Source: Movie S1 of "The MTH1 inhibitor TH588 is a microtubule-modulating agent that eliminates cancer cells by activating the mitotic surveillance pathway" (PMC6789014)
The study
The authors ask how TH588, a small molecule developed as an inhibitor of the enzyme MTH1, acts on cancer cells. They work with H460 human lung cancer cells (from a large-cell carcinoma) and combine a CRISPR screen with imaging of fixed and living cells.

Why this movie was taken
It is the solvent control (DMSO, no drug) of a live-imaging set; the companion movies show cells in 4 µM and 8 µM TH588. Unsynchronised cells were plated at low confluence, given the live DNA dye SiR-DNA (Hoechst-based, 1 µM) 16 h before filming and DMSO 2 h before filming. The grey signal is DNA, so nuclei and chromosomes are visible; spindles and cell outlines are not labelled. Single panel, wide-field screening microscope, one image every 10 min according to the methods. The movie opens with a title card, and images may be repeated in the file. No clock or scale bar is seen in the frames checked; total duration is not stated.

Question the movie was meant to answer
In cells without the drug, how does the DNA look and move as cells go through mitosis, and how long does mitosis take?

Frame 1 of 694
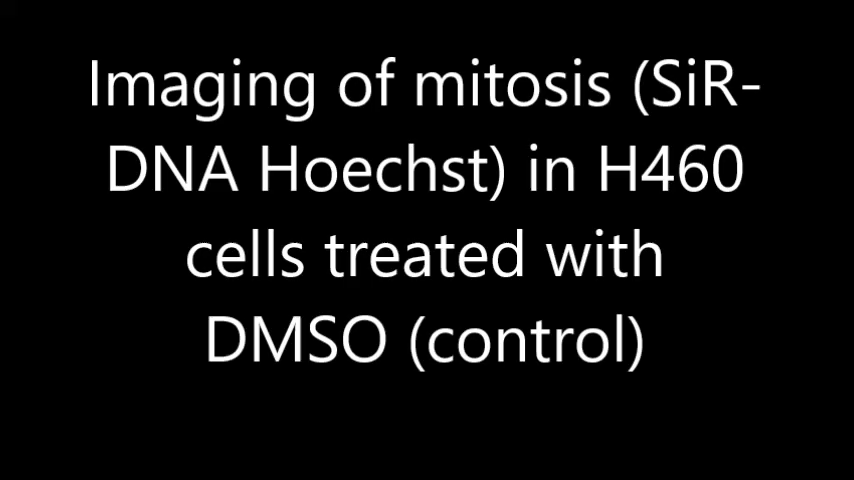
H460 cells are human lung carcinoma cells that divide continually, and the system here is the machinery that parcels out their genome at each division. In dividing human cells generally, CDK1–cyclin B drives entry into mitosis, condensins compact the chromatin, the nuclear envelope breaks down, and spindle microtubules capture kinetochores and align the chromosomes on a metaphase plate. The spindle assembly checkpoint holds the cell there until the kinetochores are attached. APC/C then triggers the destruction of securin and cyclin B, separase cuts cohesin, and the sister chromatids part before two daughter nuclei re-form and decondense.

SiR-DNA binds DNA, so it will report this cycle as changes in chromatin compaction, shape and position; spindle and checkpoint activity can only be inferred from how the chromosomes behave. These cells received only DMSO, so they set the normal sequence and duration against which TH588 can be judged. The dye is not inert: in RPE1 and U2OS cells 1 µM lowered the number of cells entering mitosis by more than 40% but did not change how long mitosis took (PMC5962532). With an image every 10 min, short steps such as anaphase may fall between images.

The opening frame is only a title card naming the DMSO control, so it shows no cells. Because the culture is unsynchronised, I expect mostly interphase nuclei with a few mitoses, but that remains to be seen.

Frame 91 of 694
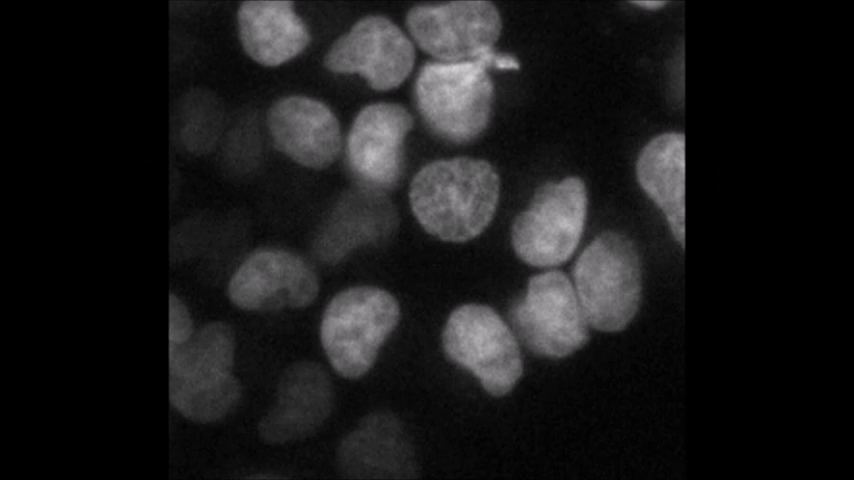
Nearly all of these H460 cells are in interphase, as expected for an unsynchronised culture: SiR-DNA fills smooth-edged oval or indented nuclei with decondensed chromatin, and darker patches inside several are probably nucleoli, which hold little DNA. With CDK1–cyclin B presumably low in most cells, the genome is still enclosed and available for transcription or replication.

The large, rounded nucleus at the centre of the group has a coarser, more mottled texture than its neighbours. It could be a late G2 or early prophase cell in which condensins are starting to compact chromatin, but only later frames can show that. A small, intense, irregular DNA-positive body lies beside two touching nuclei; it may be a condensed fragment from a dying cell, and no clear metaphase plate or anaphase pair is present. The faint, blurred nuclei are probably out of focus, so their dimness need not mean less DNA.

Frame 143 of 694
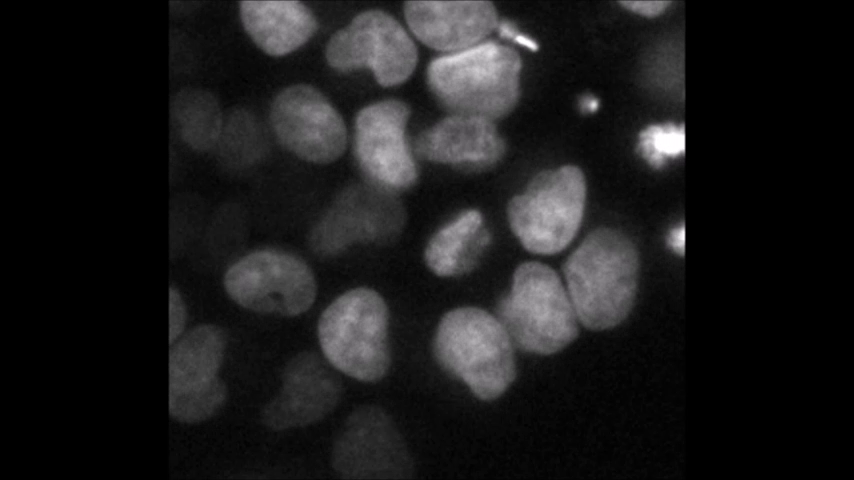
The central cell completes a normal-looking mitosis, confirming that its mottled nucleus was preparing to divide. The smooth nuclear outline gives way to separate chromosome clumps, implying envelope breakdown, and these then gather into a tight plate. Its sister sets next appear already well apart on either side of the plate's position, so separation fell between images, as expected once APC/C and separase act. No DNA visibly trails between them. Both sets then dim and broaden as chromatin decondenses, probably as CDK1 substrates are dephosphorylated and envelopes re-form; the upper daughter looks further along.

A second cell, at the right edge, follows. Its chromosomes condense, a few lie outside the main mass, and a plate forms before two bright masses appear, consistent with anaphase. That order fits a checkpoint waiting for late chromosomes. The new small DNA-positive body nearby could be debris or a lost chromosome.

In both cells about four image intervals pass between the first loose chromosomes and the first separated sets, so at one image per 10 min envelope breakdown to anaphase takes about 40 min, give or take 10. Decondensation is slower.

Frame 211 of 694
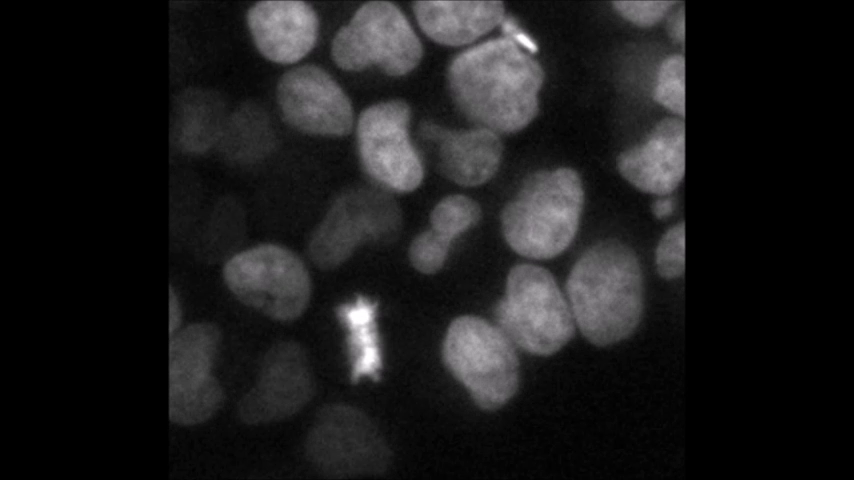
A third H460 cell, below and left of the centre, enters mitosis, and the two earlier pairs of daughters return to interphase. Its smooth nucleus turns granular and then thread-like while still enclosed, as expected when condensins compact chromatin in prophase. In the next image the outline is gone and the chromosomes lie splayed in two bands, as in prometaphase; one image later, about 10 min, they form a tight, edge-on plate. The arms jutting from both ends probably belong to chromosomes still being drawn in. Envelope breakdown and most of the alignment therefore fit within about 20 min.

In the right-edge daughters, the chromatin dims and spreads into smooth nuclei, probably with envelopes re-formed. The small DNA-positive body wanders freely: it drifts beside the central cell's upper daughter, then to a right-edge daughter, back into open space and to that daughter again, switching between sharp and ring-like as its focus changes. A micronucleus would stay inside one cell, so this is most likely loose debris and no evidence of missegregation. The central cell's lower daughter re-forms as a dumbbell, its two lobes still joined, perhaps because the envelope enclosed an unevenly shaped chromosome mass.

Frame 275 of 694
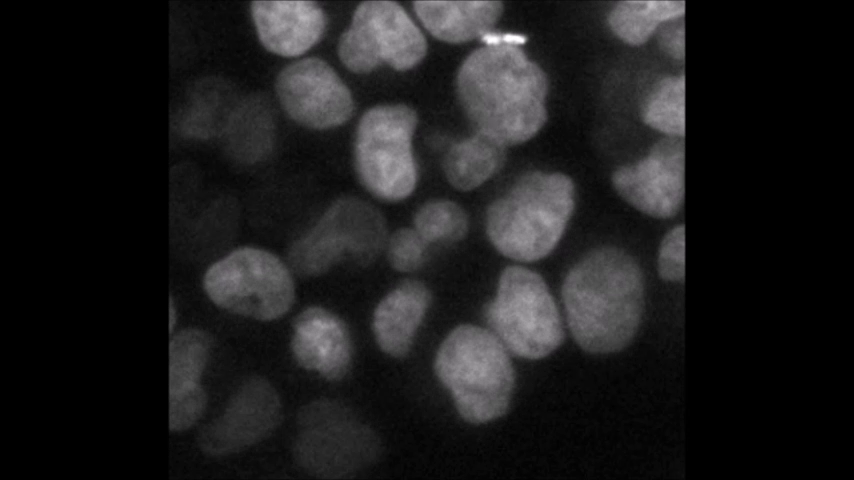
The third H460 cell divides its genome cleanly and its daughters begin leaving mitosis. Its plate stays together for one more image with its jutting arms shortened, which makes metaphase the better reading of the previous frame; the last chromosomes were probably being pulled in before the checkpoint was satisfied. The mass then broadens into a mottled block, which could be the plate tilting or sisters just starting to part. In the next image two parallel, similar-sized sets stand well apart with no DNA visible between them, so separase has presumably cut cohesin. Envelope breakdown to separation took about four intervals, or roughly 40 min at one image per 10 min.

Exit is slower: over the rest of the interval, about two hours, the sets widen, dim and turn mottled, consistent with decondensation and envelope re-formation as CDK1 activity falls. The daughter nearer the centre is now smoother and dimmer than its sister.

The older dumbbell daughter keeps two lobes, so its shape is not a brief telophase form. The small drifting DNA body comes free of the right-edge daughter once more and then leaves view, as loose debris would.

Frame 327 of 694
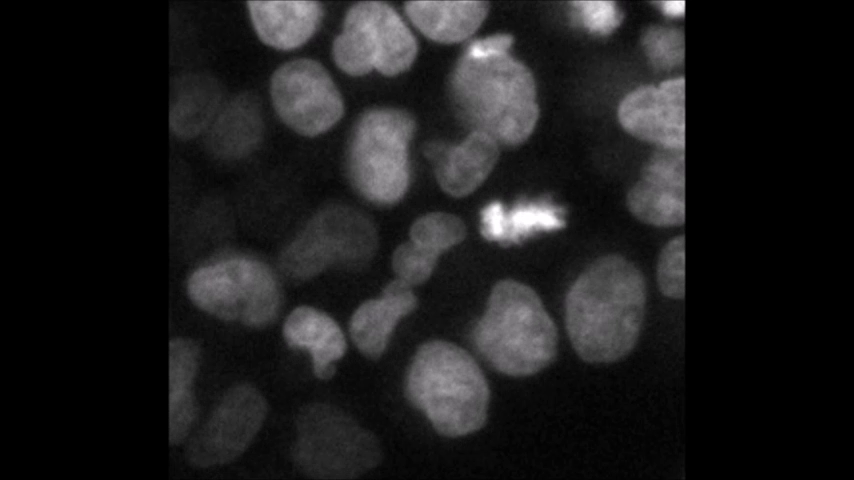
Two more H460 cells enter mitosis, at different stages as expected in an unsynchronised culture. In the cell right of centre, the nucleus rounds up, probably as the cell loosens its adhesions, and its chromatin turns granular and then coarsely threaded as condensins compact it. The chromosomes next collapse into a loose clump and, one image later, a bright plate with ragged edges. A thicker block stands out at one end, so alignment may be incomplete, with the checkpoint perhaps still active. The cell at the upper right edge goes further: its granular chromatin becomes a compact mass, then separates into two sets. It takes roughly 40–50 min from envelope breakdown to anaphase at one image per 10 min, though the image edge cuts off part of it, in line with the earlier divisions.

The third cell's daughters keep decondensing, but one re-forms with a protruding lobe and its sister elongates, one end narrowing toward the dumbbell nucleus, so irregular nuclei arise without TH588. The long-standing bright DNA body changes shape without dividing, which favours a condensed fragment over a metaphase plate.

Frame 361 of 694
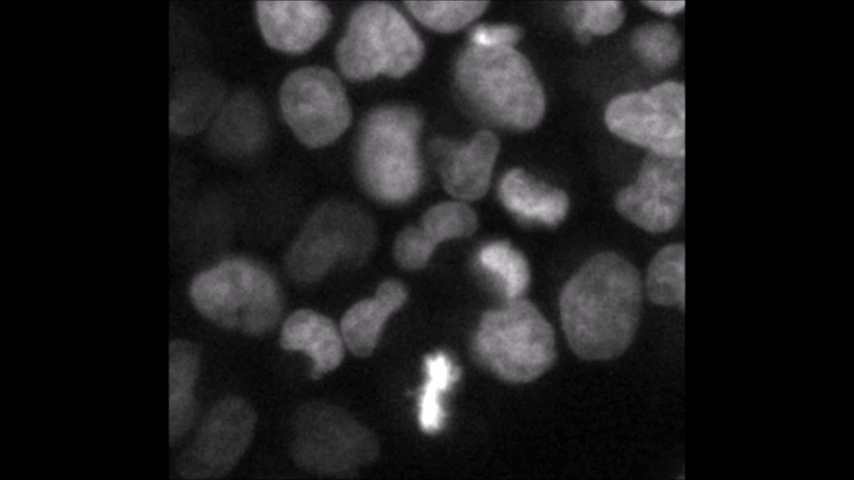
The right-of-centre H460 cell completes chromosome separation while the cell below it enters mitosis. The first cell's plate stays ragged and uneven for two more images, then appears as a broad ring, probably a plate seen partly face-on as the spindle turns or sisters just beginning to part. In the next image two compact sets stand well apart with no DNA visible between them, so separase has presumably acted. Envelope breakdown to anaphase took about 50 min at one image per 10 min, slightly longer than in the earlier cells and consistent with the slow alignment. The sets then widen and dim. The lower one curves with its hollow side away from its sister, as expected where chromosomes are gathered around a spindle pole.

The lower cell's chromatin coarsens over about two images, consistent with condensin activity in prophase. Its chromosomes then appear as splayed arms with a separate cluster, implying envelope breakdown. They draw into a three-lobed clump and then, about 20 min after first appearing free, a kinked plate with small projections, so congression is fast but perhaps unfinished.

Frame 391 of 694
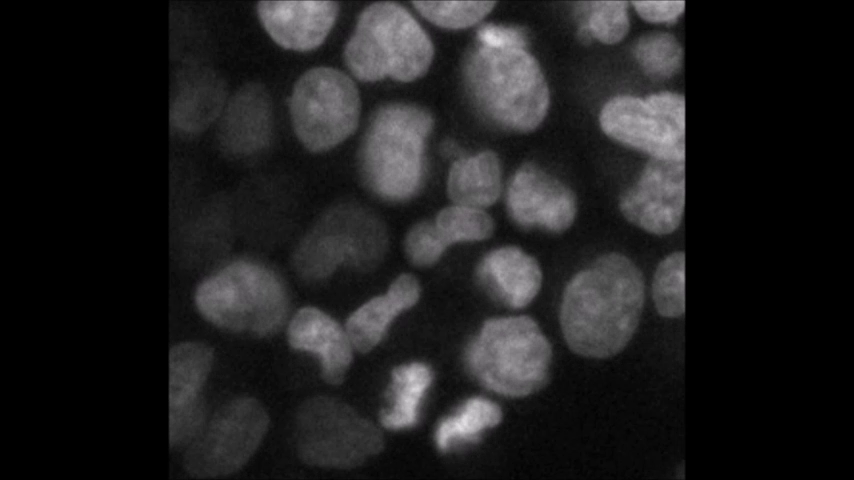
The lower H460 cell finishes aligning its chromosomes, parts them and starts leaving mitosis. Its plate persists for two more views, turning and still bristling with projecting arms, before two parallel sets appear in the next view, presumably once the checkpoint is satisfied and separase has cut cohesin. Envelope breakdown to anaphase took about 50 min at one image per 10 min, much like the right-of-centre cell. A faint haze between the sets could be trailing chromosome arms, but it clears as they move further apart, so no lasting bridge is evident. One set then shows a central gap, as expected for chromosomes ringed around the spindle axis and seen tilted. Both finally broaden and dim, consistent with early decondensation, although the old condensed fragment also dims, so focus may contribute.

The right-of-centre daughters keep decondensing; the lower one's hollow partly fills as it rounds up. The large round nucleus beneath them gains coarse, rope-like folds, possibly early prophase, but it remains enclosed.

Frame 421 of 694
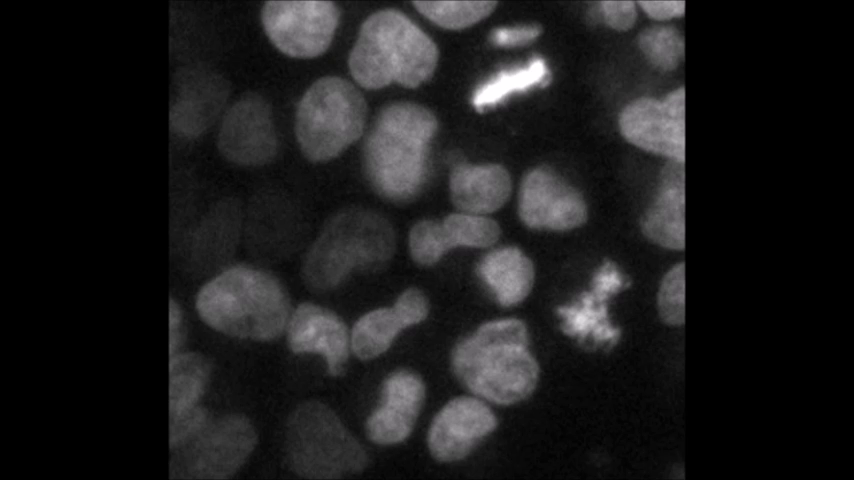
Two more H460 cells enter mitosis, and one shows how the plate is built. In the upper cell beside the old condensed fragment, chromatin coarsens over about two views while still enclosed, then the chromosomes appear as a ring around a clear centre. In other human cells, chromosomes gather this way, as a prometaphase rosette, with kinetochores held to the sides of spindle microtubules (PMC5832872). The ring closes into an uneven clump and then, about 20 min after it appeared, a tight, edge-on plate, so it has probably turned as well as compacted. The plate persists into the next view with its chromatids unparted. The fragment stays separate, so it is unlikely to be an unaligned chromosome from this cell.

The right-hand cell goes from faint granularity to distinct threads, then to a ragged clump with projecting arms, as in prometaphase.

The lower pair of daughters has smoothed and dimmed while neighbours stay steady, supporting true decondensation. The folded nucleus that might be in early prophase deepens its lobes but shows no separate threads yet, so prophase and simple envelope folds both remain possible.

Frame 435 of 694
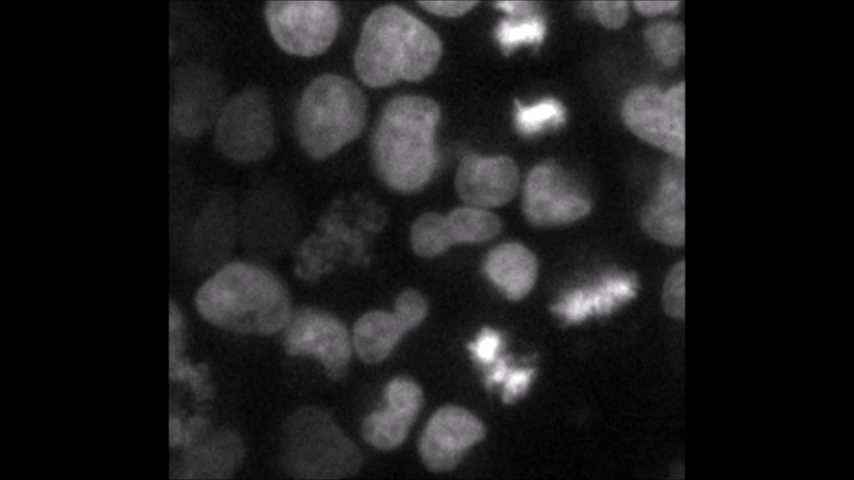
The upper H460 cell separates its sister chromatids, and this time anaphase is caught partway. Its plate becomes two parallel sets linked at their edges by faint DNA, probably chromosome arms trailing behind kinetochores already pulled poleward. One view later the sets are far apart and compact, and the links are gone, so cohesion was resolved without a lasting bridge. The short spike left on the lower set is probably a lagging arm. From ring to separating sets took about 40 min at one image per 10 min.

The right-hand cell gathers its clump into a plate within one view but holds it for two more, with ragged edges, so alignment is fast while the checkpoint may still be waiting.

The large folded nucleus was in early prophase: it rounds up, its chromatin turns to threads, and its chromosomes form an open ring, then a bright, kinked mass. This second ring supports the prometaphase reading.

The dim nucleus left of centre breaks into clumps and loses its smooth outline, and one at the lower left edge opens into loose clumps too, so both have probably just passed envelope breakdown.

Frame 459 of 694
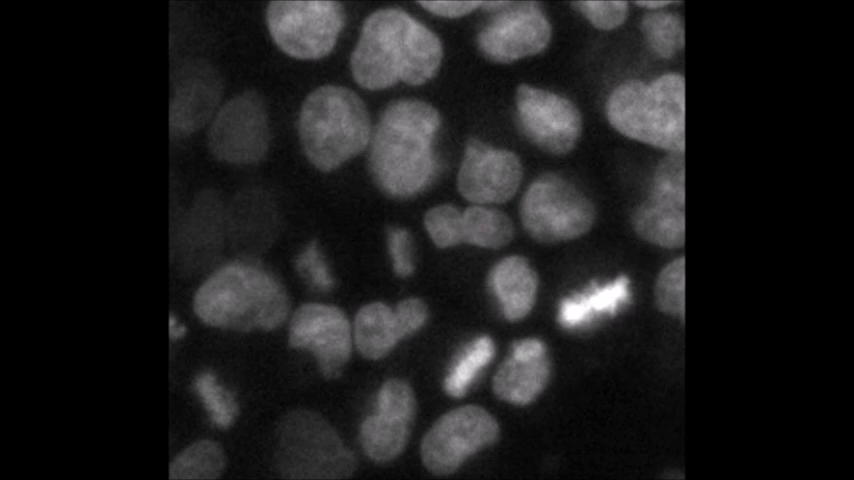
Three H460 cells pass from alignment to separation, while the right-hand cell holds its chromosomes on a plate. The formerly folded nucleus's kinked mass straightens into a tight plate, and within about three views its sister sets stand well apart without visible bridging DNA. The dim left-of-centre cell gathers its loose clumps into a plate, keeps it for about three views, then divides too. The lower-left cell probably also divides: one compact set moves inward, with a possible sister cut off by the image edge. These three take about 40–50 min from first loose chromosomes to separation at one image per 10 min.

In the right-hand cell the ragged plate tightens but the sisters do not part, roughly 90 min after its chromosomes first clumped. The checkpoint is probably still unsatisfied, which makes this untreated cell an outlier among its neighbours.

The upper daughters decondense into smooth-edged nuclei; the lower one keeps a point where the spike lay, so lagging arms may shape the new envelope. In the newer central pair, one daughter looks further decondensed, but tilt may exaggerate this.

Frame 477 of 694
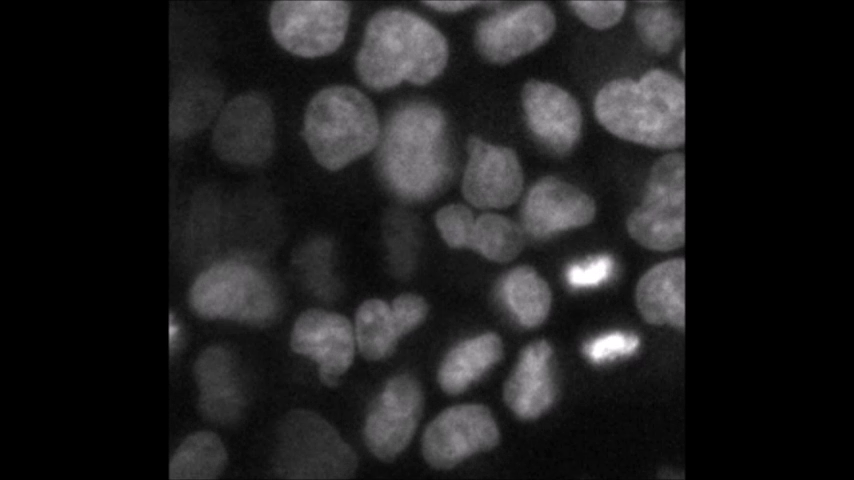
The delayed right-hand H460 cell finally separates its sisters, so the long hold on the plate ended in anaphase rather than permanent arrest. Chromosome arms still project from its plate at first; the mass then broadens, showing hollow, mottled lobes. That could be the plate tilting or chromatids starting to part, which DNA alone cannot decide. By the next view shown, two compact, similar-sized sets lie far apart without visible bridging DNA, so APC/C and separase have presumably acted. The cell took roughly two hours from first clumping if distinct images are 10 min apart, far longer than its neighbours: a slow but apparently clean mitosis without TH588.

The other recent daughters are leaving mitosis. In the central pair, the bar-like set swells into a dimmer oval, catching up with its sister and supporting decondensation. The left-hand sets also broaden and fade, though blur suggests focus contributes. The older daughter with the spike keeps its point, so that irregularity persists in the re-formed nucleus.

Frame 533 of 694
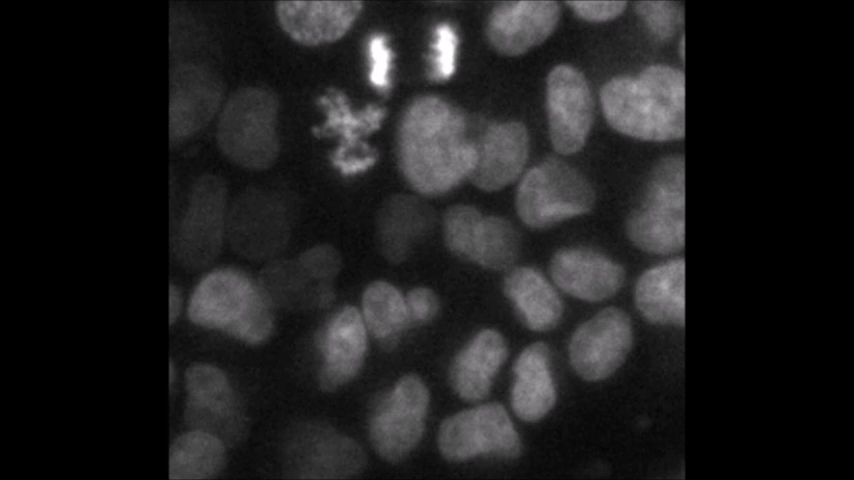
Two more H460 cells enter mitosis, one after the other as neighbours. In the notched upper nucleus, chromatin coarsens while still enclosed, the outline opens into loose threads, and these collapse into an uneven clump that sharpens into a plate over about three images. Two parallel sets then stand apart without visible bridging DNA, about 40 min after the outline was lost at one image per 10 min. That is the usual pace here, unlike the delayed cell. The nucleus just below first rounds up, then fills with fine condensed threads. Its chromosomes now lie loose as branched clumps with no smooth outline, so the envelope has probably broken down and the cell is in prometaphase. The nucleus at the top edge has turned speckled, possibly prophase.

The delayed cell's daughters swell into granular nuclei within one view, then smooth more gradually into ovals, so the long plate stage did not visibly prevent mitotic exit.

The point on the older upper daughter softens and is no longer distinct; the envelope may have remodelled, or the nucleus may have turned or been overlapped by its neighbour.

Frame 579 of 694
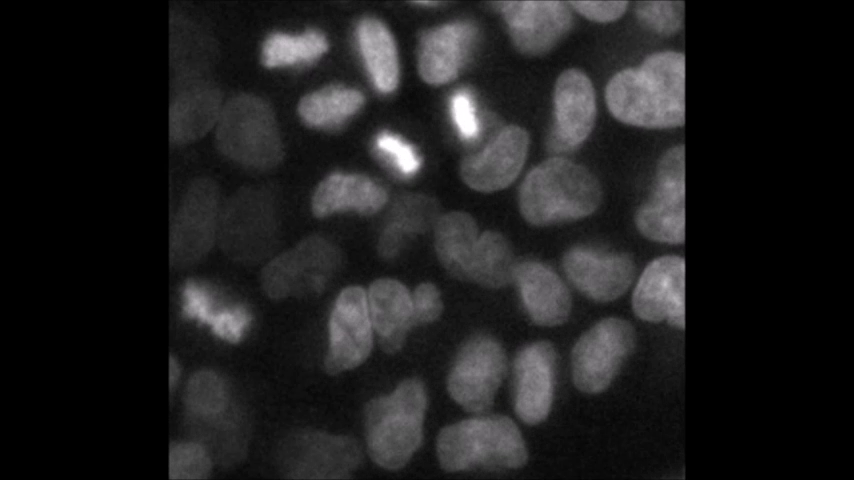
Three neighbouring H460 cells now run from chromosome condensation or alignment through to separation, and a fourth is assembling its plate. The loose prometaphase clumps draw into a plate within about two images. The plate then swings by about 45° in 20 min before the sisters part along its new perpendicular, so the spindle probably settled its axis before anaphase. The speckled top-edge nucleus was indeed in prophase: its chromosomes clump, align and hold for two views, then leave one compact set in sight, its sister only glimpsed at the edge.

The large round nucleus keeps a similar pace. Threads fill it while it is still enclosed, then come two clumps, a kinked mass, a tight plate held for two images and two clean sets. From first clumps to separated sets is about 40 min in this cell and the top-edge cell and about 50 min in the one with the swinging plate, at one image per 10 min. At the left, threads open into an arc of chromosomes, then a ragged plate, again fitting ring-like prometaphase gathering.

The earlier daughters widen and dim over several views, so decondensation again outlasts separation.

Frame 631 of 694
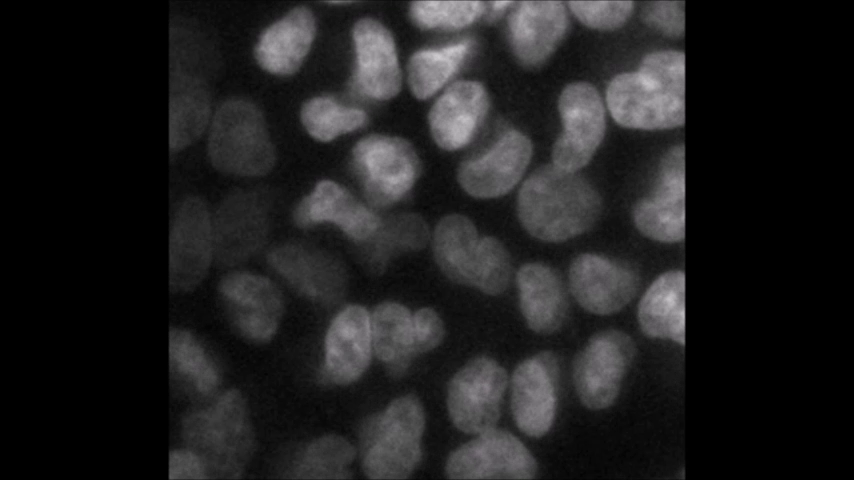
The left-hand H460 cell completes alignment and divides, leaving every visible cell either back in interphase or close to it. Its ragged plate sharpens into a thin, edge-on line within one view, as expected when the last chromosomes congress, and holds for one more image. Two compact sets then lie well apart without visible bridging DNA, one at the image edge, so the checkpoint was probably satisfied within about 20 min of full alignment. Envelope breakdown to separation took about 50 min at one image per 10 min. The inner daughter then widens and dims into a mottled oval, while neighbouring nuclei stay steady, supporting real decondensation.

The large round nucleus's daughters swell and dim most within their first few images, then round up slowly. One shows a dark centre, perhaps a re-forming nucleolus or a gap left by the chromosome ring. A compact set also appears at the top edge and fades, probably from a division centred outside the view.

Several slightly older daughters become bent, waisted or wedge-shaped as neighbours swell, so crowding may shape nuclei as well as uneven envelope assembly.

